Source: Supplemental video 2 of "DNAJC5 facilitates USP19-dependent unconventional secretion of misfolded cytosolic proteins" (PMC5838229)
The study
The authors examine how cultured mammalian cells export misfolded cytosolic proteins by an unconventional secretion route called MAPS, and test what the deubiquitinase USP19 and chaperones, including the HSC70 co-chaperone DNAJC5, do in it.

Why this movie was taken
It is part of the work on where DNAJC5 sits in cells. A live cell (probably COS7, the line used for the paper's live imaging) co-expresses mCherry-GFP1-10 (red; truncated GFP used as a model misfolded protein) and DNAJC5 tagged with photoactivatable GFP (green, visible only where activated). Cytosolic mCherry was first reduced by selective photobleaching that avoided the peri-nuclear region; DNAJC5 fluorescence was then activated in that peri-nuclear region. Panels, left to right: mCherry-GFP1-10, pA-GFP-DNAJC5, merge. Confocal (LSM 780). The printed clock runs from 0 to 295 s over 60 frames, about 5 s apart. Scale bar 5 µm.

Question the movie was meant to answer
After bleaching and activation, where are the red and green signals relative to each other, and does this change over about 5 min?

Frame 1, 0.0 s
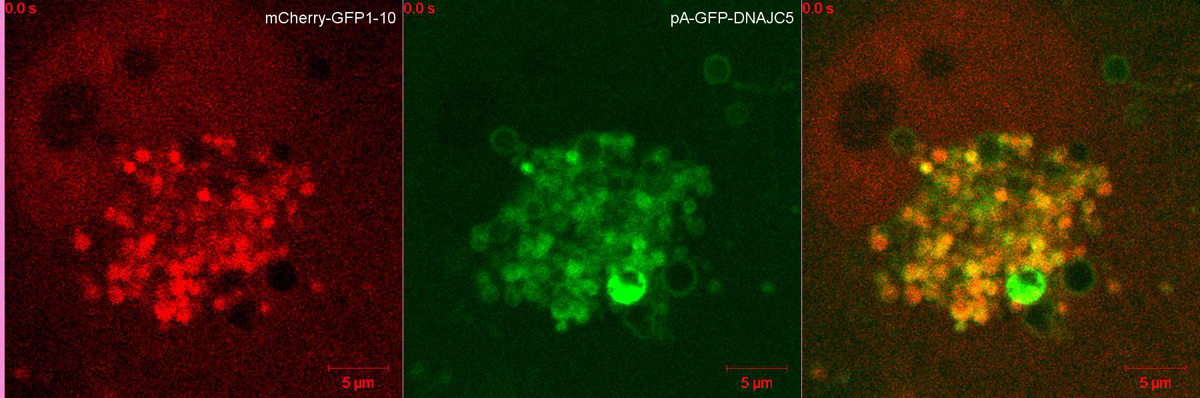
The cell is holding a misfolded protein in a crowd of peri-nuclear vesicles whose membranes probably carry the chaperone thought to help export it. In MAPS, as known from other work, ER-anchored USP19 captures misfolded cytosolic proteins, and HSC70 with DNAJC5 guides them to a peri-nuclear compartment for secretion [PMC9127312]. Whether that compartment is a late endosome is disputed: DNAJC5 also moves misfolded proteins into endolysosomes by microautophagy, and later tests argued against endolysosomes as the MAPS intermediate [PMC9809949]. DNAJC5 is held on membranes by its palmitoylated cysteine string, and its J domain engages HSC70.

Bleaching has lowered the soluble mCherry-GFP1-10, so the vesicle-associated pool stands out beside the nucleus, recognisable by its faint residual mCherry and dark nucleoli. The cargo fills roughly 1 µm bodies, while DNAJC5 occupies the same cluster and in places outlines them, as expected if it sits on the membrane around enclosed cargo. The match is uneven: some vesicles are cargo-rich, others DNAJC5-rich. Larger vacuoles have DNAJC5 rims but exclude mCherry, a thin DNAJC5 tubule away from the cluster carries no visible cargo, and one roughly 3 µm body is packed with DNAJC5 but has little cargo, perhaps membranes accumulated inside a large endosome or an overexpression product. DNAJC5 membranes are therefore not all cargo carriers.

The vesicles are probably late endosomes or lysosomes, though no marker identifies them here. The following minutes test whether cargo and DNAJC5 stay together, move together or separate.

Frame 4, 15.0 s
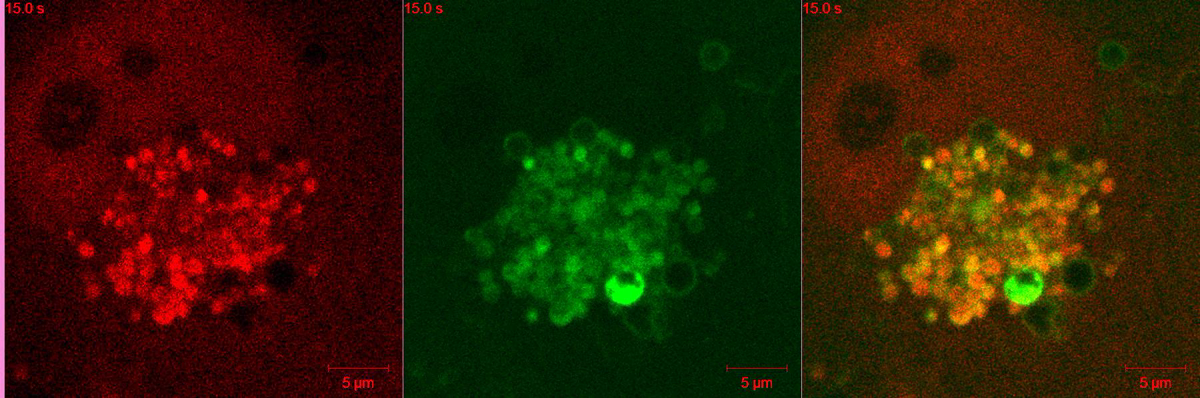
The cargo vesicles stay gathered beside the nucleus while individual members shift, and the first clear movers carry cargo and DNAJC5 together. One small DNAJC5-rich vesicle outside the cluster, on the side away from the nucleus, seems to travel about 4-5 µm inward over the 15 s, roughly 0.3 µm/s, with faint mCherry on its DNAJC5. By 15 s two vesicles lie about 1 µm apart beside the large vacuole, because a more cargo-rich one was already waiting there. The approach suggests motor transport, probably by dynein along microtubules, as is typical of late endosomes and lysosomes, though no tracks are labelled. A third doubly labelled vesicle detaches from the cluster's lower edge and slides about 2.5 µm along it.

Most other vesicles jostle by about their own diameter or less, as expected of crowded, tethered organelles. The DNAJC5-rimmed vacuoles also drift but still exclude mCherry, and the DNAJC5-packed body stays put. Farther out, tiny DNAJC5 specks without detectable mCherry come and go, so not every mobile DNAJC5 membrane carries visible cargo. DNAJC5 shows no obvious spread into the surrounding cytoplasm, which fits stable membrane anchoring. Shared movement argues that cargo and DNAJC5 belong to the same organelle rather than merely overlapping in a crowd; no secretion is seen.

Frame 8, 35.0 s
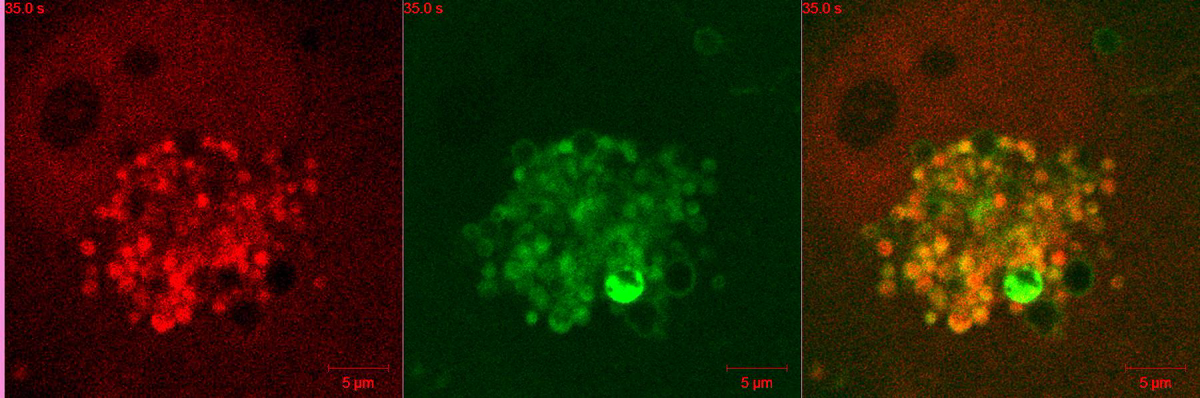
The vesicle cluster keeps its cargo and its place beside the nucleus, while two carriers just outside it meet and part. At 20-25 s a cargo-rich vesicle and a fainter one sit only about 1 µm apart beyond the large DNAJC5-rimmed vacuole; by 35 s they are nearly 3 µm apart, the fainter one having edged toward the cluster. The cargo-rich one wanders about 1 µm per 5 s without joining its neighbours. Which of the two made the earlier inward run cannot be settled, because they were too close at 15 s, but the fainter is the better guess. Each keeps mCherry with its DNAJC5, strengthening the case that both belong to one organelle, and the contact was not fusion. Such run-and-pause motion is typical of late endosomes and lysosomes, and probably reflects motor detachment, opposing motors or tethering.

Within the cluster, a short row of cargo vesicles near the nucleus persists as a group. A cargo-rich vesicle becomes distinct beside the large vacuole, probably by moving into focus rather than filling within seconds. The vacuoles still exclude mCherry; an outlying one drifts about 1 µm and dims, perhaps leaving the focal plane. I see no clear fusion, cargo release or spread of DNAJC5 into the cytoplasm.

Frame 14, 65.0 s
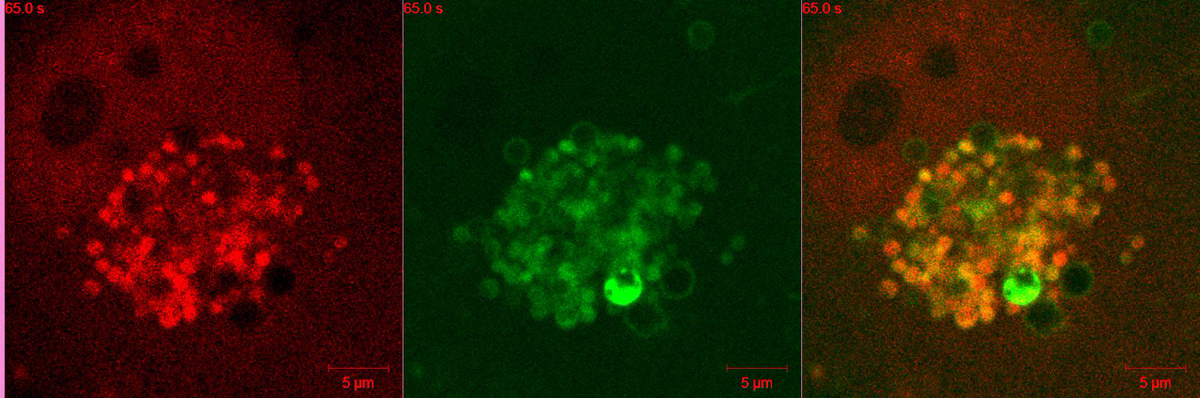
The two outlying carriers separate and meet again, each moving in its own way. The cargo-rich one moves in steps of up to about 2 µm, skirting the cluster, and ends nearly 4 µm from where it began, with mCherry and DNAJC5 still together. The other, richer in DNAJC5 with fainter mCherry, is probably the vesicle that swings about 4 µm away by 50-55 s and is back beside its neighbour at 65 s, its main return step covering about 3 µm in 5 s (0.6 µm/s). The two remain distinct at 65 s, about 1.6 µm apart, so I read this as an encounter, not fusion. The excursion and return fit intermittent transport or switching between motors, rather than steady capture by the peri-nuclear pool.

At the opposite edge, another doubly labelled vesicle edges outward by about 1 µm. A small DNAJC5-richer vesicle at the cluster's far side from the nucleus shifts inward after 40 s and is lost by about 60 s, probably among neighbours or out of focus.

Within the cluster, the cargo-rich vesicle beside the DNAJC5-packed body barely moves, suggesting tethering or crowding. DNAJC5-rimmed vacuoles persist without gaining cargo; the distant one now shows a clear rim again, supporting a focus change behind its earlier dimming.

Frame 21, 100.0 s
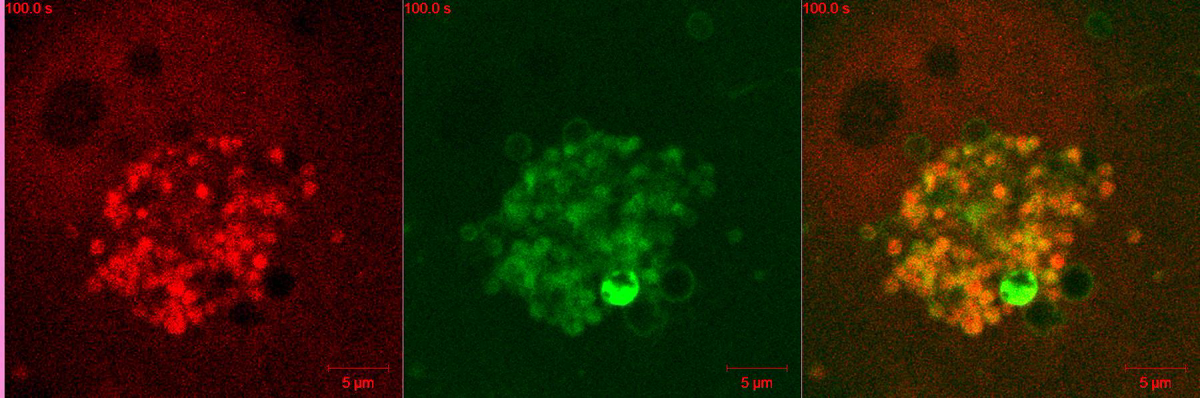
The outlying vesicles show that the encounter at 65 s was transient. The DNAJC5-richer vesicle leaves its cargo-rich neighbour after 75 s; a spot that is probably the same one lies about 4 µm farther along the cluster's outer side at 80 s and is heading back by 85 s. If so, it covered more than 3 µm in 5 s each way, near 0.7-0.8 µm/s, a pace that suggests motor-driven runs rather than diffusion. The two are again side by side at 90-95 s, about 1.5 µm apart, then by 100 s stand nearly 4 µm apart because both moved: the DNAJC5-richer one about 1.6 µm outward, the cargo-rich one about 1 µm the other way. Repeated contact and separation argue against fusion. The cargo-rich vesicle otherwise wobbles by about 1 µm with mCherry and DNAJC5 together.

On the opposite edge, the doubly labelled vesicle that had edged outward slips back by under 1 µm, as expected of a tethered or bidirectionally pulled organelle. Inside the cluster, one cargo-rich vesicle shifts slightly and appears brighter and rounder, probably from a focus change rather than rapid filling.

Otherwise the pool holds together: the vacuoles still exclude cargo, the DNAJC5-packed body stays in place, and neither label visibly disperses.

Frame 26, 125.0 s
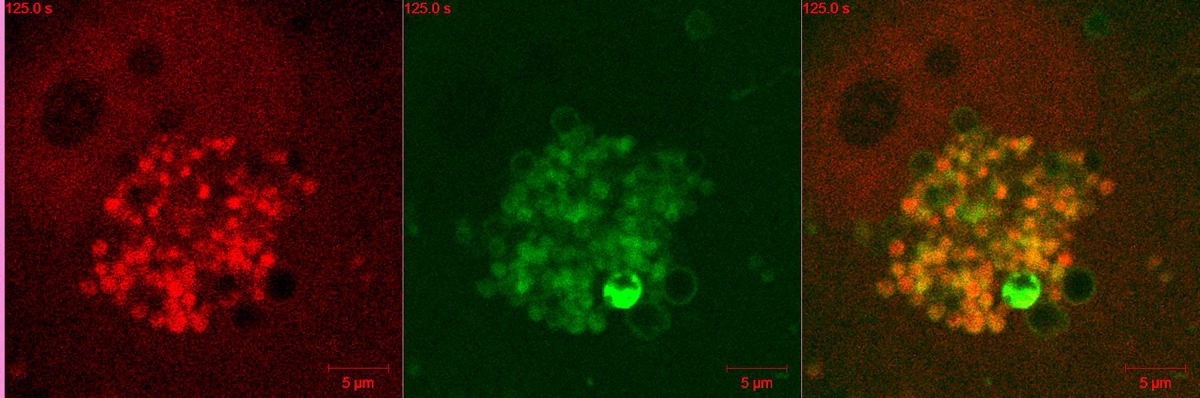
The outlying cargo vesicle now runs outward and comes back, so transport around the pool goes both ways. It stays put until 105 s, covers about 3 µm outward by 110 s (0.6 µm/s) and another 2 µm by 115 s, then returns about 3 µm by 120 s and pauses, again close to the DNAJC5-positive, cargo-fainter vesicle. That neighbour shifts only about 1 µm per step throughout, and it is the difference in cargo content that tells the two apart. mCherry and DNAJC5 travelled together in both directions, and two vesicles remain, so there is still no sign of fusion. A run, a reversal and a pause within 15 s suggest that opposing motors, perhaps kinesin and dynein, work on the same vesicle.

Inside the cluster near the nucleus, a cargo-free gap among the vesicles shows a DNAJC5 outline by 115-120 s, so it is probably another vacuole coming into view rather than a vesicle that has released its cargo. A DNAJC5-rimmed vacuole on the nuclear side also drifts outward by about 1 µm. Elsewhere, cargo and DNAJC5 remain in the same vesicles, with small rearrangements and no visible dispersal.

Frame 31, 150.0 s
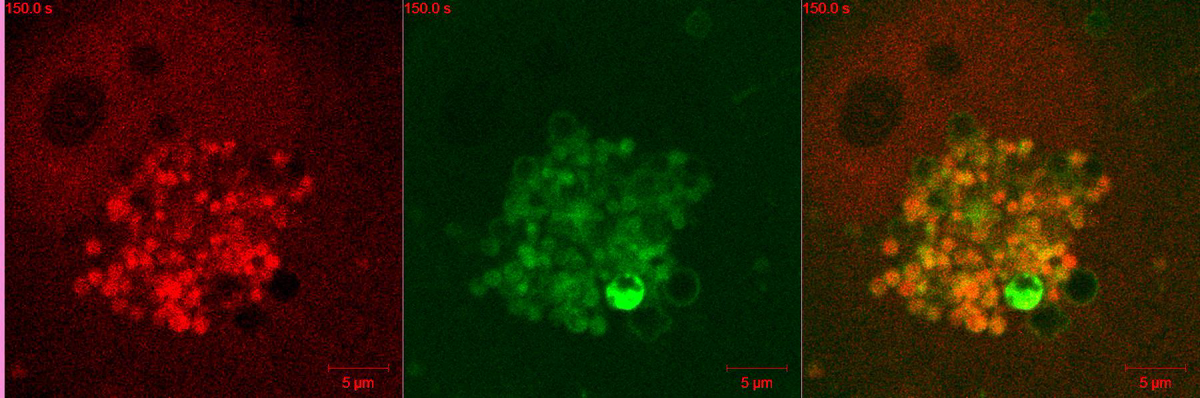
The peri-nuclear pool rearranges locally rather than exchanging vesicles over long distances. On the nuclear side, several cargo vesicles shift by roughly 1 µm and by 145-150 s crowd closely together. Their changing spacing suggests independently mobile organelles, and close contact alone does not show fusion. At the opposite edge, doubly labelled vesicles slip outward by about 1 µm, the outermost one fading as it goes, consistent with tethering or opposing motors.

The outlying carriers now behave differently. The cargo-rich one has paused and shifts about 1 µm or less, with mCherry still on its DNAJC5. Its DNAJC5-richer partner has left by 130 s, probably with a run of about 3 µm to the edge of the imaged area, where it is lost. Between 135 and 150 s a much smaller DNAJC5 vesicle, without detectable mCherry, creeps about 2 µm inward toward the same spot, so mobile DNAJC5 membranes are not all cargo carriers.

Near the large outer vacuole, cargo vesicles now surround a small cargo-poor gap more clearly. It could be a vacuole or just space between neighbours. A cargo vesicle also becomes distinct at the cluster's upper flank by 145 s, too fast for filling to be the likely cause. The vacuoles still exclude mCherry, and DNAJC5 remains with the cargo-bearing cluster, supporting stable association without visible release.

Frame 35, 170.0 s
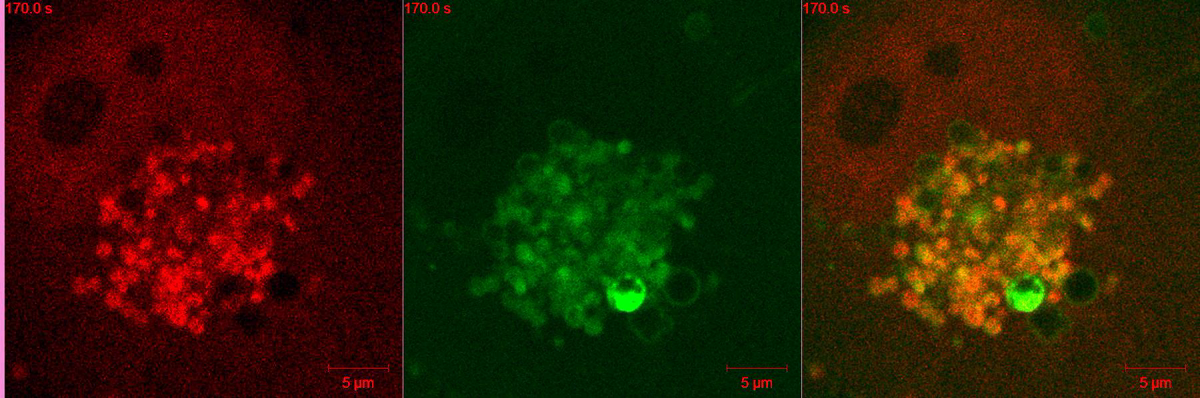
Two outlying vesicles return to the peri-nuclear pool, one behind the other, so the outward runs did not commit these carriers to the cell periphery. The first is about 2 µm on its way by 155 s and covers another 2.3 µm by 160 s (roughly 0.45 µm/s), halting beside the large DNAJC5-rimmed vacuole. The second passes at 160 s almost exactly where the first had been at 155 s and joins it by 165-170 s, where the two can no longer be told apart. Following the same path suggests a shared microtubule, though no tracks are labelled. Both carry mCherry and DNAJC5 together, and their pace fits dynein-driven runs ending in tethering or detachment.

Inside the cluster, two neighbouring cargo vesicles close on each other, touch at 160 s and appear as one round spot at 165-170 s. That spot holds no more mCherry than the brighter of the two did before, about two-thirds of their sum, so one vesicle sliding over or under the other fits better than fusion, though near-saturated signal limits the test.

The cargo-poor gap near the large vacuole shrinks and changes shape as surrounding vesicles shift, favouring space between neighbours over a vacuole. The rimmed vacuoles still exclude cargo, and the pool keeps both labels without visible dispersal.

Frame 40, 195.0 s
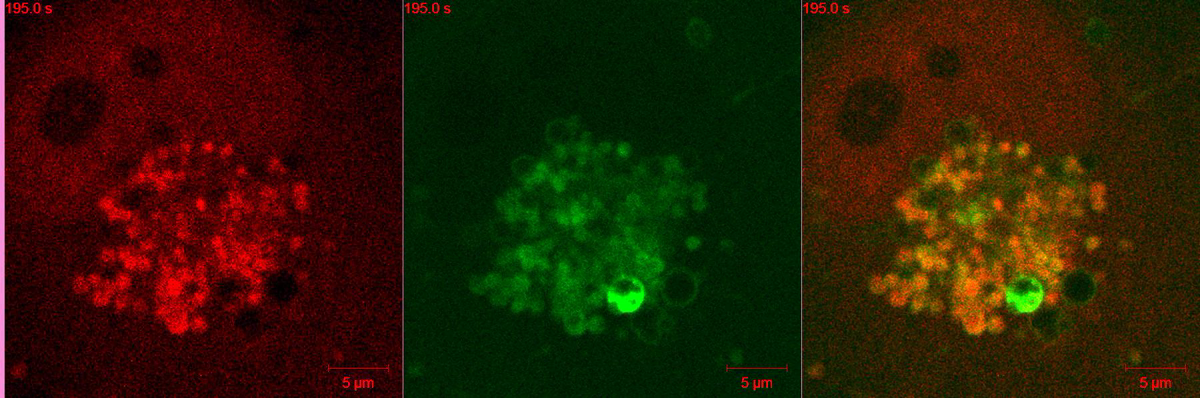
Transport and crowding now pull neighbouring carriers apart, so the return to the pool noted at 170 s was only a short stop for one of the two. By 175 s they are again separate. One remains at the rim of the large DNAJC5-rimmed vacuole, with faint mCherry, as if tethered. The other moves outward, covers about 3.3 µm between 180 and 185 s (0.7 µm/s), then slows to under 1 µm per 5 s. Faint mCherry stays with DNAJC5 throughout. The burst fits a motor run, perhaps kinesin, and the brief halt suggests a weak tether or a pause, not fusion with the vacuole or with each other.

On the same flank, an elongated cargo body resolves between 180 and 190 s into two doubly labelled vesicles, and one is nearly 3 µm from the other at 195 s. Fission would share out cargo and DNAJC5 this way, but two touching vesicles parting is simpler.

The spot left where two cargo vesicles overlapped at 160-170 s persists at about single-vesicle brightness, so fusion gains no support. Elsewhere, vesicles jostle, vacuoles still exclude cargo, and neither label visibly disperses.

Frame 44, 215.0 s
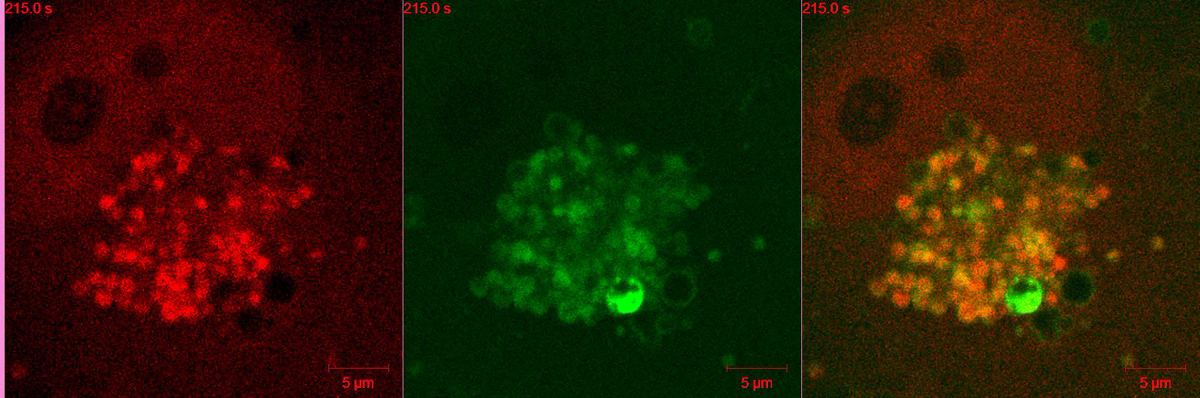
Fresh carriers from the flank now do the running, and cargo and DNAJC5 ride together through a reversal. The two vesicles that parted there have left the cluster and by 200 s sit about 1.6 µm apart. One then runs outward about 4 µm in 5 s (0.8 µm/s) and slows near the edge of the imaged area, while its partner stalls. By 215 s the runner is back about 3.5 µm, roughly 0.7 µm/s, with mCherry and DNAJC5 both visible. The two could have been swapped at 200 s, but the outward-then-inward run does not depend on that. Such a reversal probably reflects kinesin and dynein alternating on one vesicle, and the outward leg ends without visible release. The carrier that left the large vacuole after 170 s is now parked about 7 µm away and only jitters.

Labelling remains uneven: a cargo-rich, DNAJC5-poor vesicle becomes distinct near the large vacuole by 205 s, and a small DNAJC5-rich, cargo-poor one stands out beside the central DNAJC5-rich patch. Both appear too fast for loading, so focus or jostling is likelier. Beside the lower DNAJC5-rimmed vacuole, a smaller cargo-free ring of DNAJC5 becomes distinct by 200 s, pressed against it. Two vesicles at the cluster's lower edge press together by 215 s, but contact alone is not fusion.

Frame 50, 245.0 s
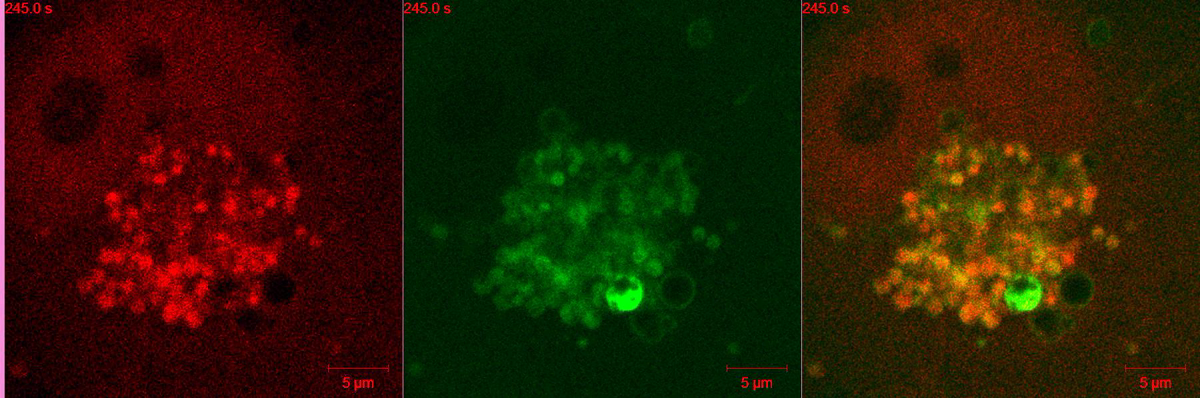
The runner outside the pool parks and then comes home, another excursion that ends without visible release. It moves outward about 1.5 µm by 220 s and stays there, faint in both labels, until 235 s, then covers about 2.4 µm inward by 240 s (0.5 µm/s) and nearly 2 µm more by 245 s. Its stalled partner barely shifts, and another doubly labelled vesicle edges out of the flank to sit beside it by 235-245 s. The carrier parked on the far side also begins to move back, by just over 1 µm at 245 s. Return after long pauses fits dynein re-engaging, although the motor is unseen.

On the nuclear side, a faint vesicle bearing DNAJC5 and a little mCherry moves about 2 µm toward the cluster by 230 s, then nearly halts a few micrometres short of it; a second faint DNAJC5 vesicle closes up behind it.

The lower-edge vesicles that pressed together at 215 s now resolve as two, so that contact was not fusion. An elongated cargo body near the nucleus also resolves into two by 230 s; separation of touching vesicles is simpler than fission. The small DNAJC5 ring still adjoins the lower vacuole as a separate outline at 240 s. Within the pool, cargo and DNAJC5 stay associated, and the rimmed vacuoles still exclude mCherry.

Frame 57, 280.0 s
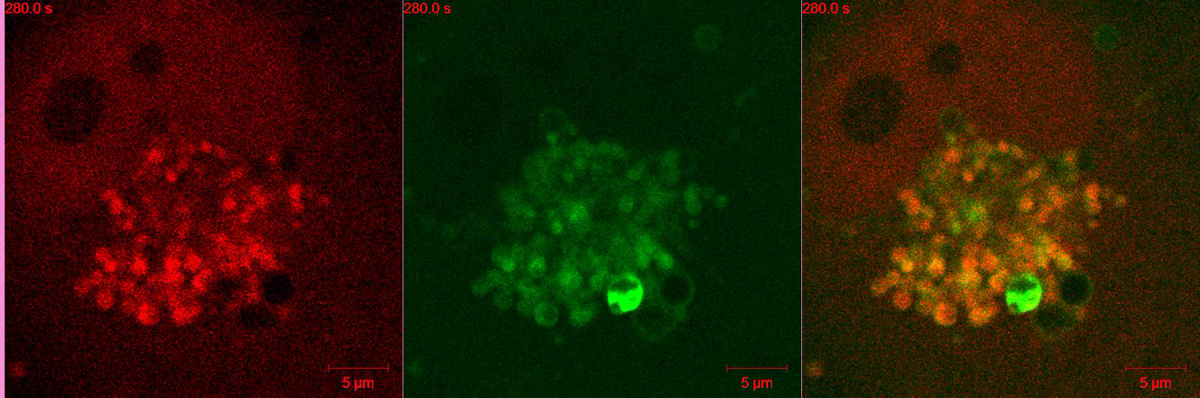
The outlying carriers keep roaming around the pool instead of leaving it. The returning runner turns along the flank toward the nuclear side, covering about 6 µm between 245 and 270 s in steps of 1-2 µm (roughly 0.25 µm/s) with mCherry and DNAJC5 both visible, then fades as it slows, probably out of focus. The flank pair close up by 255-260 s, drift about 2.5 µm the same way and end beside the cluster, still two vesicles, so proximity again did not mean fusion. On the far side, the parked carrier travels about 4 µm back by 260 s, with both labels, and then seems to dock at the lower DNAJC5-rimmed vacuole, where it can no longer be separated from the rim. Long pauses between runs fit brief motor engagement.

The small DNAJC5 ring and the lower vacuole share one continuous outline by about 255-260 s. Fusion of two vacuoles would look like this, but so would the wall between them leaving the focal plane.

Near the nucleus, two cargo vesicles approach, touch by 255-260 s and appear as one spot by 265 s. The survivor is neither larger nor brighter, so one vesicle slipping out of focus fits better than fusion. Two lower-edge vesicles move apart by about 1 µm, behaving as separate organelles. Both labels dim slightly, probably from bleaching; cargo and DNAJC5 stay clustered, and the vacuoles still exclude mCherry.

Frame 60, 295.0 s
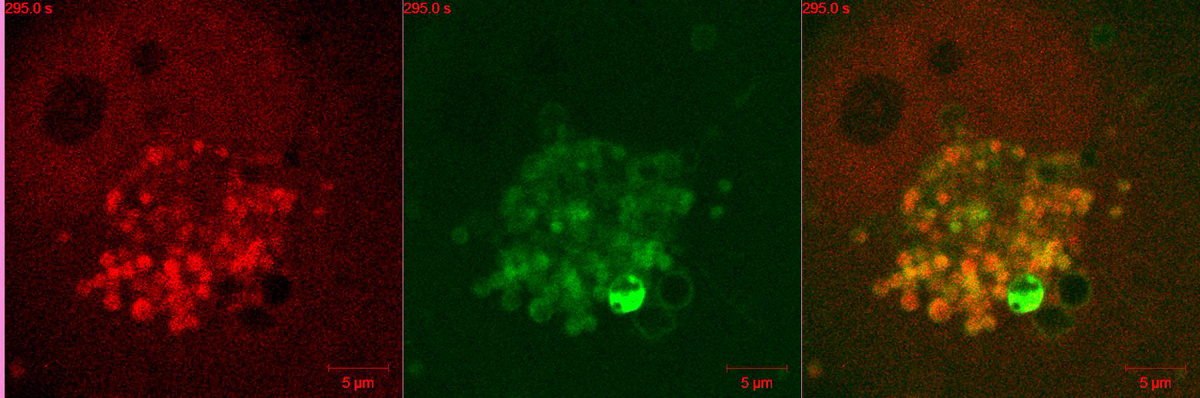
Carriers shuttle in both directions to the end, and cargo travels with DNAJC5 wherever both can be seen. The vesicle that seemed docked at the lower vacuole is free again by 285 s, with both labels, and is probably the one about 4 µm farther out at 290 s (0.8 µm/s, suggesting a motor run). At 295 s a faint DNAJC5 spot lies about 4-5 µm beyond that, as if the run continued; its cargo cannot be read there, and nothing indicates release. On the flank, the two vesicles that had rested beside the cluster peel away from it again, both with mCherry and DNAJC5, and stand about 2 µm apart at 295 s. On the nuclear side, a faint doubly labelled vesicle creeps about 1 µm inward by 290 s and stalls, as if tethered. A very faint, straight line of DNAJC5 also runs outward from beside the large vacuole at 285-295 s, perhaps a membrane tubule.

The pool itself only jostles, and its vacuoles still exclude mCherry. Over about 5 min, cargo and DNAJC5 thus stay largely associated, though unevenly, on mobile vesicles, as expected if DNAJC5 resides on cargo-bearing compartments. That association alone does not show that DNAJC5 drives export, and DNAJC5 that was not activated remains invisible.

